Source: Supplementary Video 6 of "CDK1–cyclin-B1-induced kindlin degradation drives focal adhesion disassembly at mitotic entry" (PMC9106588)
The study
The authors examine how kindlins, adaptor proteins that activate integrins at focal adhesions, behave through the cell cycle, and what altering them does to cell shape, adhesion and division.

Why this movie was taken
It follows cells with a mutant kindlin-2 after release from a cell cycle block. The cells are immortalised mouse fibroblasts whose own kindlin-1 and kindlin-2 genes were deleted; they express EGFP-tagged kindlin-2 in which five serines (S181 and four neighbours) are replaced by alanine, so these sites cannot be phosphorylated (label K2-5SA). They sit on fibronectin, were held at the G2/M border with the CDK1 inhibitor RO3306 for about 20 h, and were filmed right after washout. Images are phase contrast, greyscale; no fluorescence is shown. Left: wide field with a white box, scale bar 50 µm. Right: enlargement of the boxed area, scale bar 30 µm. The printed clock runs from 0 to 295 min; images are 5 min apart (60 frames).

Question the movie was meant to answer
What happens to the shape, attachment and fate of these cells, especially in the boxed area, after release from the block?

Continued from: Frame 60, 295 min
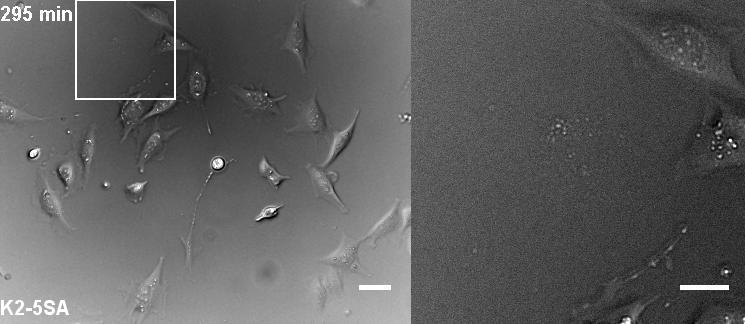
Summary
Adherent cells divide by weakening integrin adhesions while CDK1 drives the actomyosin cortex to round the body; remaining contacts then guide respreading. Here K2-5SA is the only kindlin supporting those integrins, and in the boxed cell rounding and release came apart. From 0 min this cell carried a bar 17–20 µm long, probably a metaphase plate, that turned through many angles over 20 min, then steadied. Its body rounded between about 40 and 60 min, but a thin, ruffling sheet some 75–90 µm across stayed spread around or beside it until 200 min. On that sheet the body stretched into a lens by 95–125 min, recontracted by 135–155 min, moved off-centre and was drawn back by 200 min. Cortical tension and edge adhesion probably kept competing, neither prevailing. I saw no furrow. At 205 min the sheet collapsed and the cell blebbed; by 250 min it was fragmenting, and by 275 min its remains had detached, leaving specks. Other cells varied: two rounded by 10–20 min and split at about 50 and 80 min into attached products, one split at 245 min, and several stayed round for an hour or more.

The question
The movie answers this partly. For the boxed cell, shape and fate are fairly clear: a late rounding of the body alone (40–60 min), repeated partial flattening (95–125 and 175–200 min), then blebbing, probably death, and detachment (205–275 min), without visible division. Lasting attachment is supported by the sheet's continuous, moving edge, though no adhesion marker is shown. Across the field, K2-5SA does not abolish rounding, probable division (around 50–95, 205–215 and 245–290 min) or reattachment, so the boxed cell is one outcome among several. In the study's wild-type kindlin-2 movie, the boxed cell is round by 5–10 min with no visible sheet left, divides at 30 min and has respread by about 80 min; in its other K2-5SA movie, a round cell body also stays on a spread sheet undivided through 195 min. These fit a release defect, but single cells, with no DNA or adhesion label and a long CDK1 block, do not prove that lost phosphorylation caused it, or the death.

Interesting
First, the boxed cell's thin periphery stayed spread and ruffled while its body was round (60–200 min). Integrin contacts and Rac activity may persist at the edge despite mitotic contraction. I am confident of the persistent sheet, unsure of the cause. Imaging paxillin, a Rac sensor and a cyclin B reporter together would test it.

Second, the probable plate rotated by some 50° every 5 min before the body rounded, then steadied. A flat cell may give astral microtubules poor cortical anchorage, and delayed chromosome alignment could lengthen mitosis; in HeLa cells, blocking the normal loss of adhesions before mitosis raises failed divisions (PMC6122981). My confidence in the rotation is moderate, since images are 5 min apart. Live H2B, tubulin and cyclin B reporters would decide, and would show whether the cell slipped before dying.

Third, division may end badly in survivors. One ball became two bodies at 205–215 min but looked like a single attached cell by 240 min, and another long-round ball became an attached spindle from 270 min without visibly splitting. Failed cytokinesis and slippage would each give a tetraploid cell; overlap of daughters could mimic the first. My confidence is low. A membrane label with H2B, and DNA content afterwards, would test it.

